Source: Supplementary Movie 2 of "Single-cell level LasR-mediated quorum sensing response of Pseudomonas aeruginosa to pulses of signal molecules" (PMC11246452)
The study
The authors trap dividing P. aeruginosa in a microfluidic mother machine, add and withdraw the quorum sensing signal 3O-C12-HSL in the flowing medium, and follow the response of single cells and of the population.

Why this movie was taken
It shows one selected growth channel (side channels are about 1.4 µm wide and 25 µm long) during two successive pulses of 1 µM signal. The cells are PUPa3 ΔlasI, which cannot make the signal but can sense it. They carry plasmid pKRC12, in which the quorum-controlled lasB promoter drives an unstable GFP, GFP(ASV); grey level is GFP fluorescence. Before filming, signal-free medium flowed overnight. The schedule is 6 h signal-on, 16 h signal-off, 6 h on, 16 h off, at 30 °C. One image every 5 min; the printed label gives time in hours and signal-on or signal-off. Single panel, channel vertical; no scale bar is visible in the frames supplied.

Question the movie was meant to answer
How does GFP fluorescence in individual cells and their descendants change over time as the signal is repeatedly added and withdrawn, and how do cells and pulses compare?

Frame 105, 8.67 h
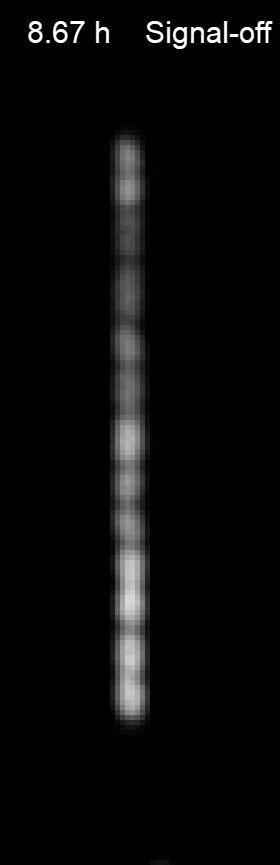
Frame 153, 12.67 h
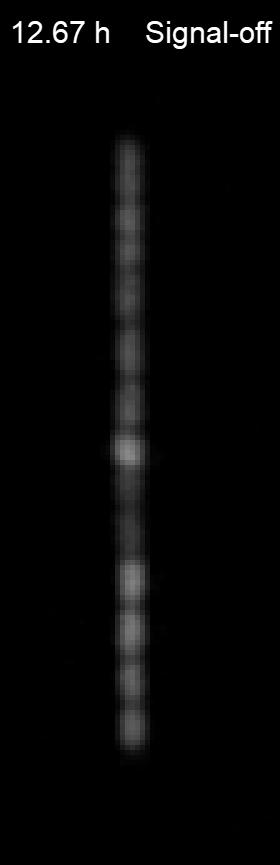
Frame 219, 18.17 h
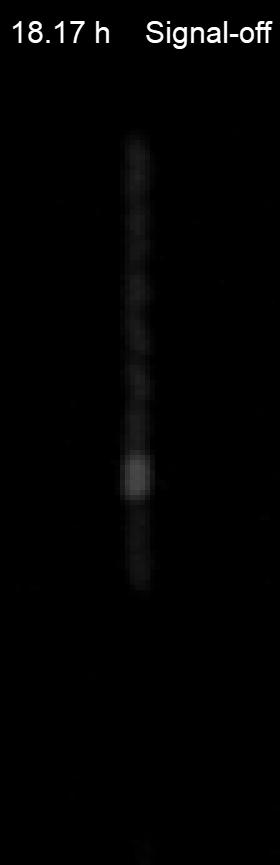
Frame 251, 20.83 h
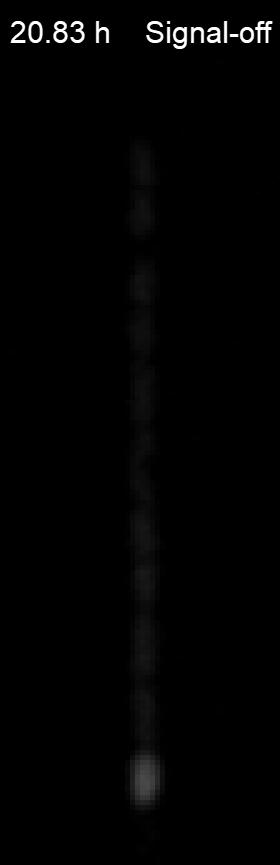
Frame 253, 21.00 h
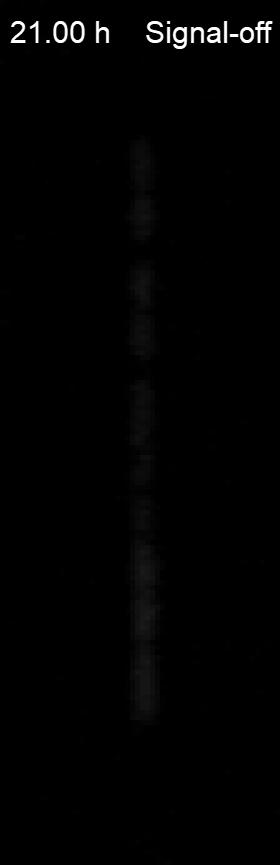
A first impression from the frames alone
Non-growing cells keep an unstable reporter bright for hours. Seen: each of these cells neither lengthens nor divides and hardly fades while growing neighbours fade severalfold; the second loses only about a tenth of its GFP in 2.7 h. Known: GFP(ASV) is normally removed by energy-dependent proteases, so stopping growth alone should not preserve it. Inference: weak proteolysis in a dormant, damaged or energy-poor cell, or continuing synthesis. The cells could be persister-like, or the reporter could be misread as sensing in arrested cells.

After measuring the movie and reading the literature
Some cells that stop growing keep their glow
Three bacteria that had stopped growing stayed bright for hours after the signal was washed out; in the one channel where it could be measured, their growing neighbours dimmed mostly because their fluorescent protein was spread through more cell volume, not because it was destroyed.

No test that separates making GFP from destroying it is possible here: there is no translation block, viability stain or energy sensor. What follows concerns 2 arrested cells in one channel and 1 in another movie.

After washout both cells named by the reader stop lengthening and stay bright. The first shrinks from 45 to 34 pixels and keeps 95% of its total GFP over 6 h; the second holds its length and keeps 96% over 5.1 h. Saturation and bleaching do not explain this. Movie S1 has 1 such cell, flat for 3.3 h.

The reader argued that an unstable reporter should vanish unless proteases are weak. The neighbours test this, because each arrested cell plugs the channel and nothing behind it can leave. In 2 of 2 such stretches, occupied length more than doubles while total GFP changes by +3% and -12%. Growing cells on balance also destroy little GFP; they dim mainly by dilution, and arrested cells have stopped diluting. The paper supplies the reason: the half-life here is 6.3 h, and LasR leaves the promoter slowly.

Several measurements pull the other way. With no synthesis the published rate would leave 53-58%, not 95-96%. Late in the first stretch neighbours lost a net 0.039 per hour while the first cell lost none. The Movie S1 cell lost 0.20 per hour without lengthening before it went flat, so stopping growth is not enough to stay bright. But the opposite idea, that arrest blocks destruction, also has evidence against it: the arrested cells kept GFP better than the neighbours' total in only 2 of 7 windows, and the second cell lost 0.08-0.09 per hour in 2 of its 3 windows. Windowed rates scatter by nearly 0.1 per hour, so only the averages over hours are firm.

What is seen is persistence in 3 cells and near-conservation of GFP around 2 of them. Why they arrested, whether they live, and what balances decay are untested; nothing bears on persistence under antibiotics.

The paper displays such cells without remark: the second in Fig. 1b, and a flat trace with undivided branches in Figs S1 and S3. Fig. S3 also has a long undivided branch that fades. Retention of GFP by non-dividing cells is established in E. coli (PMC2377270; PMC5738893). What is left is a practical caution for this reporter: a late bright cell may simply have stopped growing, so total GFP and growth should be read together.

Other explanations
1. Proteolysis specifically weakened in arrested cells (reader's inference): about 0.25 as a contributor. For: 95-96% kept; the Movie S1 change from -0.20 /h to about 0 in 1 cell. Against: growing neighbours' total is about as flat; arrested cells did better in only 2 of 7 windows; cell 2 lost 0.08-0.09 /h in 2 of its 3 windows, close to the published 0.107 /h; starved cells in PBS still lost about 0.11 /h.
2. Residual synthesis balancing slow decay: about 0.5 as a contributor. For: the paper's model; conserved totals in neighbours. Against: the model ties synthesis to growth rate, so an arrested cell should make less.
3. Dead, sealed cells holding inert GFP: about 0.3, not separable from 1. For: shrinkage of cell 1 and of the S1 cell. Against: cell 2 did not shrink and its total varied; none leaked or lysed while in view.
4. Saturation, display floor, bleaching or focus as the whole cause: below 0.05 for the main movie. In Movie S1 position and apparent width shift near the change, so focus may contribute there.
5. Persister-like cells: untested; no antibiotic challenge to tolerance and no regrowth seen.

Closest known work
Nearest, PMC2377270 (opened, passages): GFP-dilution assay in E. coli; non-dividing cells keep high GFP while dividing cells dim. Same principle; differs in species, flow cytometry and highly stable GFP.
PMC5738893 (opened, passages): a non-growing VBNC E. coli cell in a mother machine stays more than twice as bright as persister progeny after 21 h in medium, read as an active promoter. Same device type and appearance; differs in antibiotic treatment and a GFP of 8 h lifetime.
PMC12244630 (opened, passages): ssrA-tagged GFP (half-life about 59 min) in Yersinia falls on entry to stationary phase, the opposite outcome.
PMC11246452 (source, opened): half-life and unremarked plots.
Left as new: only the case of an ASV-tagged quorum reporter in spontaneously arrested P. aeruginosa, with neighbours' total GFP measured. Not found in ten searches.

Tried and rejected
Automatic tracking failed for cell 1 after frame 187 and cell 2 before 187; those frames were left out of the fits. A bright pair in pulse 2 (frames 488-515) stays bright but overlaps and drifts out of view, so its growth cannot be judged; not counted. The fade of other cells in Movie S1 (-0.44 /h) cannot be compared with growth because cells leave. A single conserved-total claim for every period was rejected: 1.5 h windows vary by up to about 0.09 /h either way.

